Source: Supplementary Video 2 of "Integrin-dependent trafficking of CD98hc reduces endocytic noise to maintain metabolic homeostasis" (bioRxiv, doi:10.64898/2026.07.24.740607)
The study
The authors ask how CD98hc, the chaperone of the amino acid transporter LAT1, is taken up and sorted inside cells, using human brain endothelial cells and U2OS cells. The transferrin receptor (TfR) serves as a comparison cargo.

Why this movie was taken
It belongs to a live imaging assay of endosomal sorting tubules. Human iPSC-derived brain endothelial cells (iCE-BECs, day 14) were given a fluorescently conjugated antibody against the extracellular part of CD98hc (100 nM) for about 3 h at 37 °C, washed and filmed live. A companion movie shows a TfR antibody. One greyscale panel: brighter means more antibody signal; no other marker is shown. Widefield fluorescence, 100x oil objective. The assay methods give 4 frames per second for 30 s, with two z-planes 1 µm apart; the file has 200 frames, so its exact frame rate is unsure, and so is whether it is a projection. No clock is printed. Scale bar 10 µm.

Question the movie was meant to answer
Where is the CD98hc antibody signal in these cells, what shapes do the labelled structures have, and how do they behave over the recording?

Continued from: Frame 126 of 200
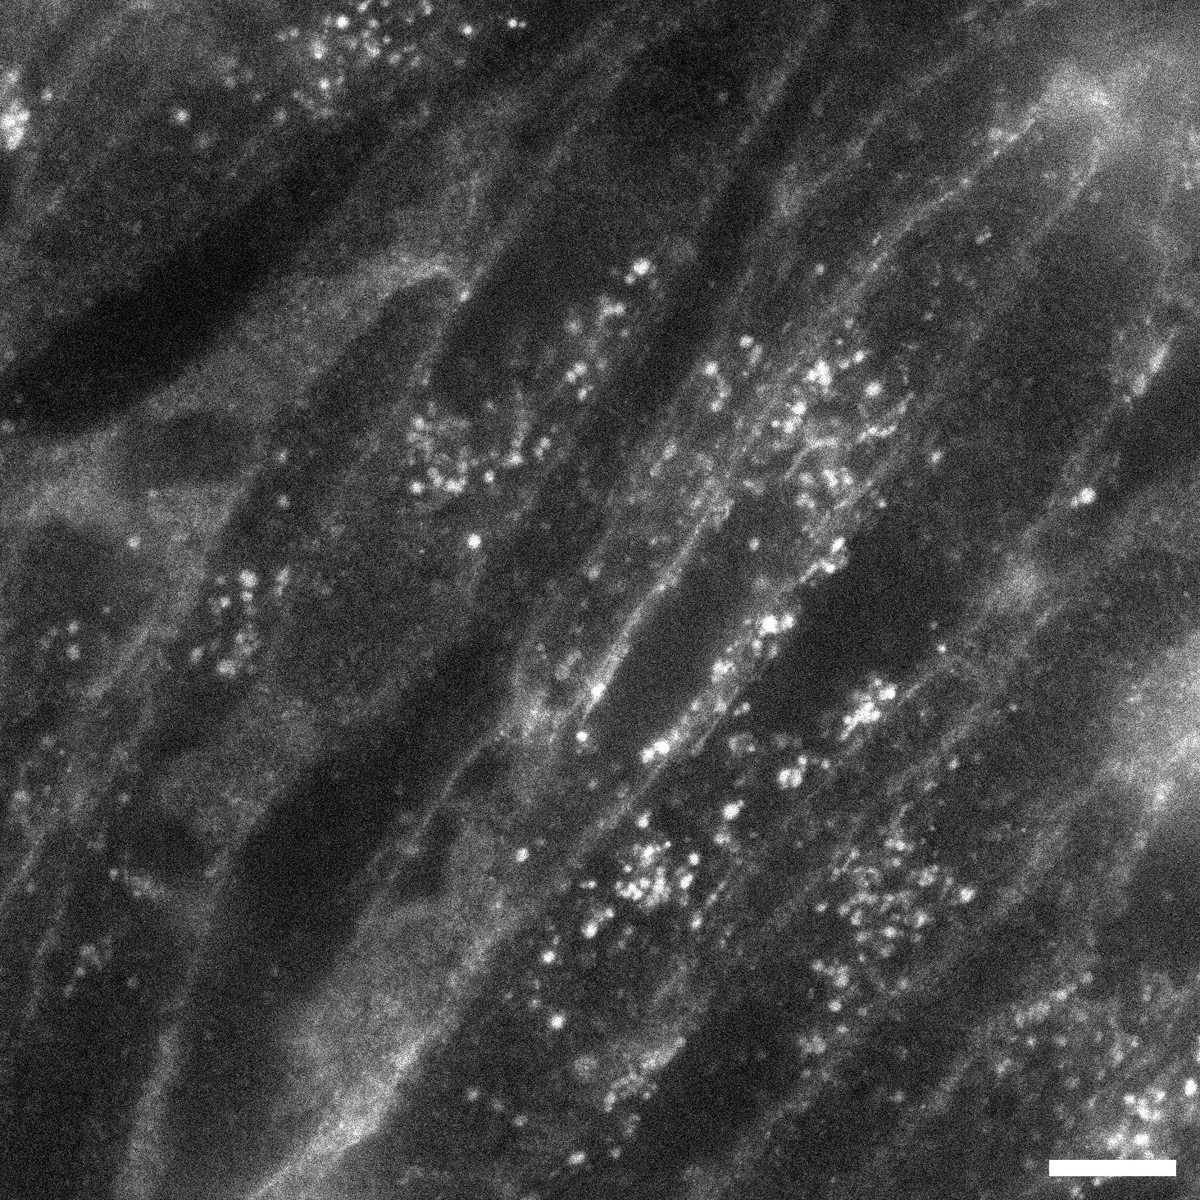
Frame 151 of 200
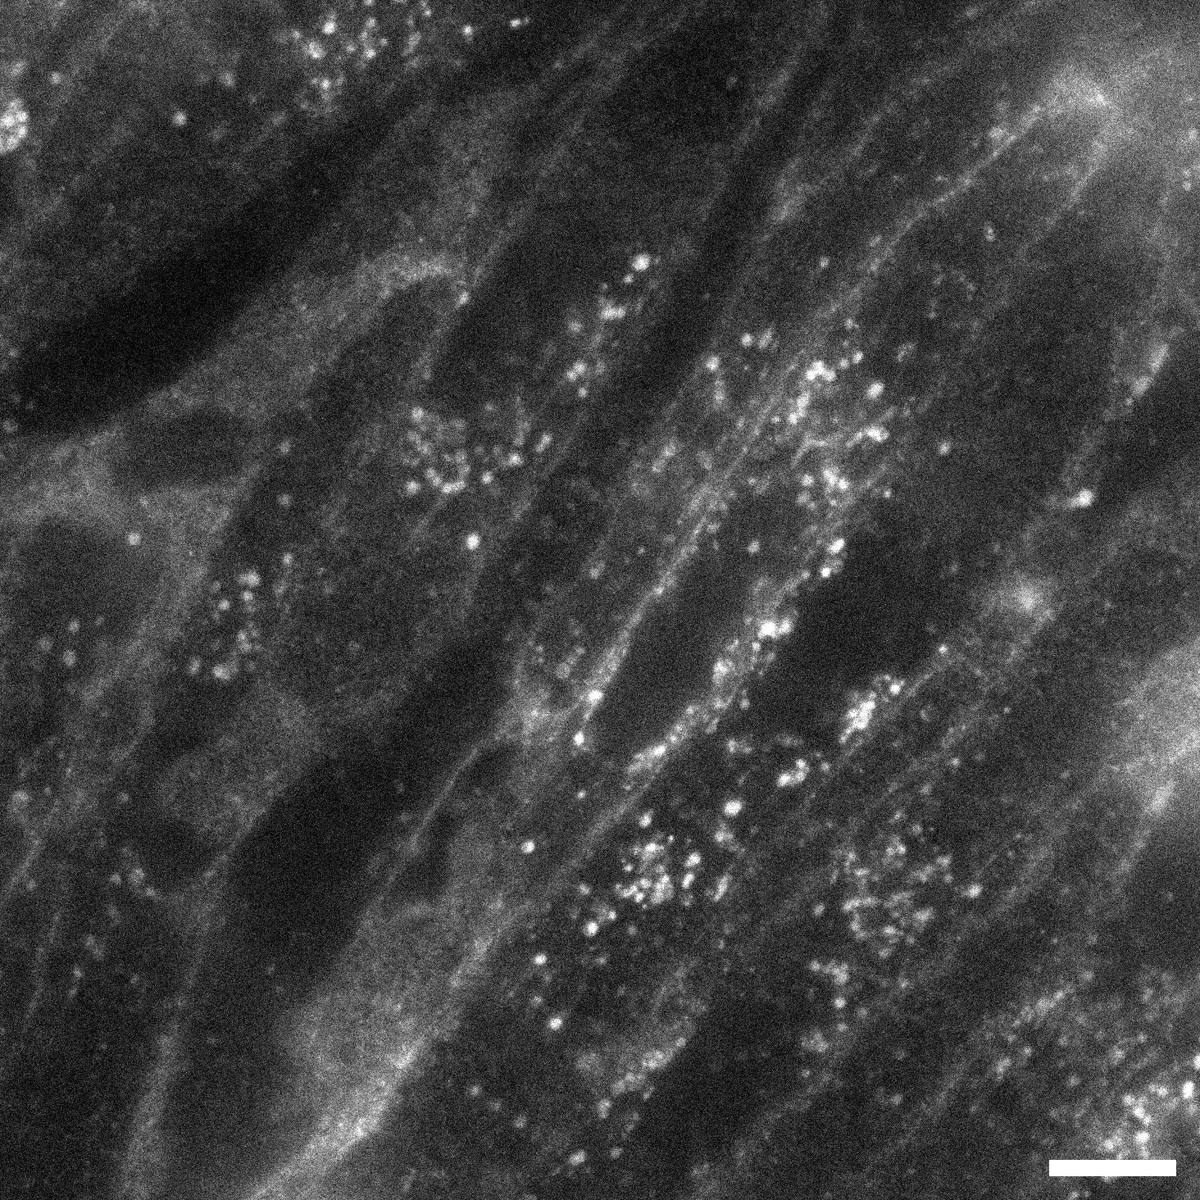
The endosomal system is remodelling tubule-like carriers while its larger stores stay anchored. Beside a round-compartment cluster in a neighbouring cell, a bright compartment at one end of a slender thread about 3–4 µm long travels some 2.5 µm along the thread's line and joins a thickening on it midway through, forming a short bright rod with a thin tail. The compartment was probably drawn along a track it shares with the thread, or along the tubule it belongs to; docking and fusion cannot be told apart here.

In another neighbouring cell, at the cluster where the first thread was followed, a thin process extends about 3 µm away from the round compartments in the second half, so tubules grow from as well as slide toward these stores. In the largest cluster, the long tubule keeps its bend but goes on shortening, its free limb falling to about 2.3 µm, and the slender thread at the outer edge grows fainter.

At the end of the row beside the presumed nucleus, bright compartments spread into a fainter, narrower string along the cell's long axis. This more likely reflects rearrangement along a shared track than antibody loss, since the row remains. The punctum parked beyond the largest cluster shifts only about 1 µm. The blurred patch becomes compact and bright again, so its earlier fading was probably movement through focus. Cell-edge signal stays steady.

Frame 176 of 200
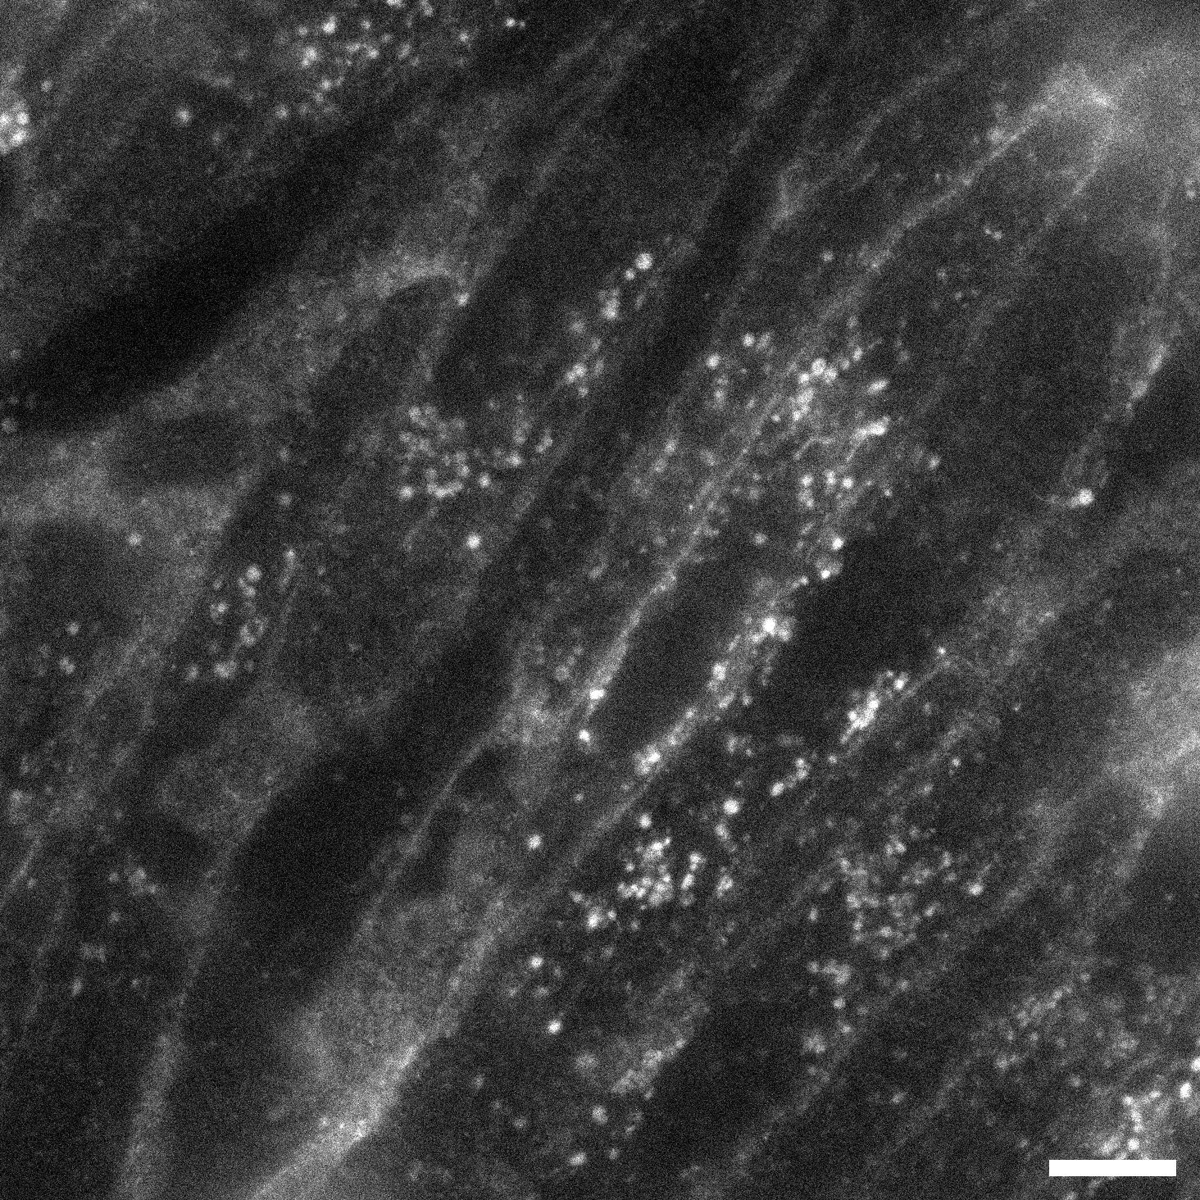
The endosomal system is regrouping some compartments while stretching out others, so its clusters look like flexible assemblies, not fixed bodies. At the end of the row beside the presumed nucleus, the faint string gathers early in the interval into a brighter group of puncta and stays compact. This reversal supports the earlier reading of rearrangement without antibody loss. Roughly 10 µm away, the compact group formed from the folded rod loosens into a short chain along the cell's long axis, with separate members visible, so it had probably not fused.

The formerly parked punctum moves about 1.5 µm back toward the largest cluster, more slowly than on its runs. That suggests brief motor engagement or the slow pull of a tether. Within that cluster one tubule shortens as another grows: the bent thread's free limb falls below 2 µm while its bend persists, and from about the middle of the interval a new thin thread extends about 3 µm from a bright compartment at the cluster's outer side. A process lengthening from a round compartment that stays in place fits an endosome or lysosome extending a tubule, although focus may help reveal it; no scission is resolved.

The blurred patch fades again from about a third of the way through, as loose out-of-focus material would, while nearby compartments stay sharp. Cell-edge signal remains steady.

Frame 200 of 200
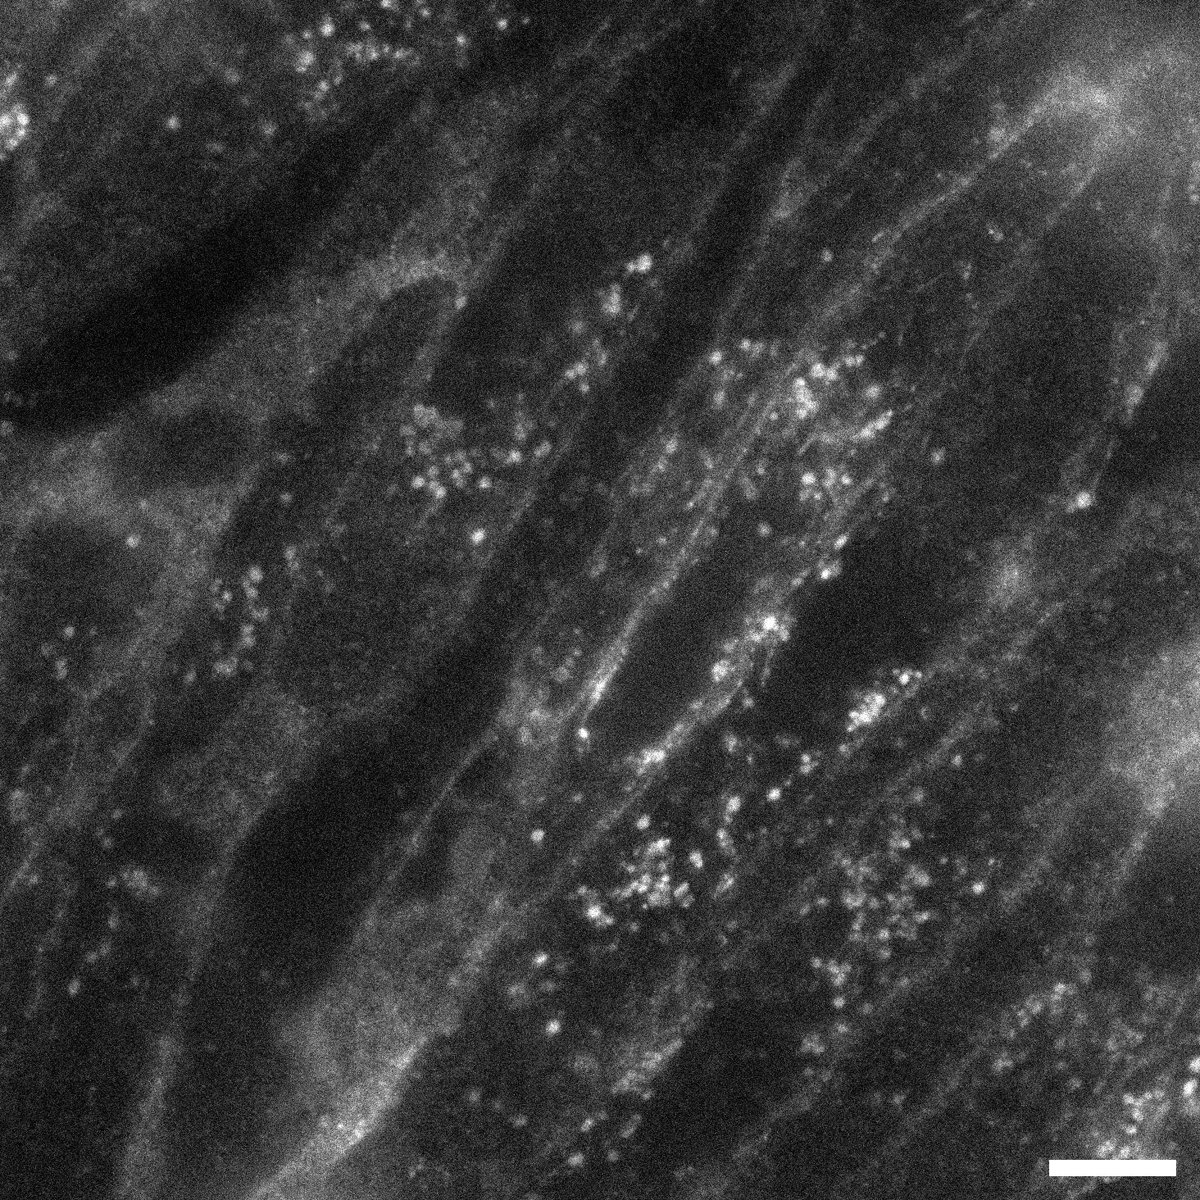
The endosomal system ends the recording with its main antibody stores still anchored while single carriers and tubule-like threads move around them. One small punctum that had sat almost still beyond the tightened row beside the neighbouring nucleus suddenly moves about 2.7 µm to the row's end, over half of it in one quick run before it slows, probably drawn along a shared microtubule. Nearby, a short chain opens further into separate puncta, again arguing against fusion.

In the largest cluster, the thread that had just grown from a bright compartment shortens again and is no longer distinct, so it was extended only briefly. The bent tubule keeps its bend, but its free limb shrinks to little more than 1 µm. Beside the presumed nucleus, puncta strung below a bright group look increasingly like one thin thread about 3 µm long. These fit flexible endosomal tubules, though focus may contribute and no scission is resolved. A bright punctum at that nucleus's far edge spreads into a short streak along the edge late on; its summed signal does not fall, so its antibody has been rearranged or tilted, not lost.

Overall, most bright internal antibody sits in round compartments, with few tubules. Whether these recycle CD98hc or deliver it to lysosomes cannot be told without markers.

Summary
Brain endothelial cells hold CD98hc antibody in two pools after about 3 h of feeding: bright internal compartments and a fainter haze with lines along cell edges, probably receptor still at the surface. From frame 1 to 200 (tens of seconds, exact rate unsure), the internal clusters stay in place, several beside presumed nuclei, while their members rearrange. Single compartments move about 1–3 µm in runs, creeps and long pauses. One makes two runs of just over 2 µm by frame 51, parks to about frame 126, then shifts 1 µm onward and 1.5 µm back by frame 176. Rows tighten, string out and regroup along the cells' long axes (frames 51–176), probably on microtubules and with tethering. A few tubule-like threads extend, bend and retract. The longest, in the largest cluster, is one thread visible from frame 1 to 200: its free limb grows from about 3 to 7 µm (frames 20–99), draws back quickly to 5 µm by frame 105, and is little more than 1 µm at the end. No cut-off fragment is seen. One outer thread looks separated from its base around frames 51–91 and joined again afterwards, so scission is not established. Edge signal keeps its pattern. Mean brightness falls by about 40%, in haze and puncta alike, as bleaching would cause, so it does not show antibody loss.

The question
The movie answers this partly. Location and shape are fairly clear: most bright internal antibody lies in round compartments, many about 1 µm or less across, clustered or in rows, with fainter signal over the cells and along their edges (frames 1 and 200). Probable tubules are few; the curved thread at frames 51–101 is the best example. Behaviour is visible as anchored clusters, short stop-and-go movements and threads that lengthen and shorten (frames 26–200). In the companion TfR movie, one cell shows many small scattered carriers and several tubules at once, up to about 10 µm long, without continuous cell-edge lines. That fits a more tubular, less surface-held TfR pool, but it is one field each, with different cell shapes and brightness. Compartment identity, sorting, recycling and degradation are not shown.

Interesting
First, neighbouring cells differ: some hold dense clusters, others mostly haze, and some elongated areas are nearly dark throughout. This could mean unequal CD98hc expression or uptake, but gaps, nuclei or focal height could explain it. The difference is clear; its cause is uncertain. Test with membrane and nuclear dyes, z-stacks and an acid wash to remove surface antibody.

Second, tight groups and rods reopened into separate puncta (frames 126–200). Compartments may dock, or simply share a track, without fully fusing. I am moderately sure, given the resolution. Test with two sequential antibody colours and super-resolution imaging, plus tubulin labelling and nocodazole.

Third, tubules grew from round compartments and drew back without a visible cut (the long one, frames 20–200; a second, frames 165–194). They may be failed or slow sorting tubules, or tubular late endosomes or lysosomes. In other cells CD98 enters recycling tubules directly, and in umbilical vein endothelial cells fed CD98 antibody can reach LAMP1 compartments [PMC3839925], so either is possible. Extension and retraction are fairly sure; identity is not. Test with sorting-nexin, Rab11, Rab22A and LAMP1 markers, co-fed TfR antibody and fast volumetric imaging.

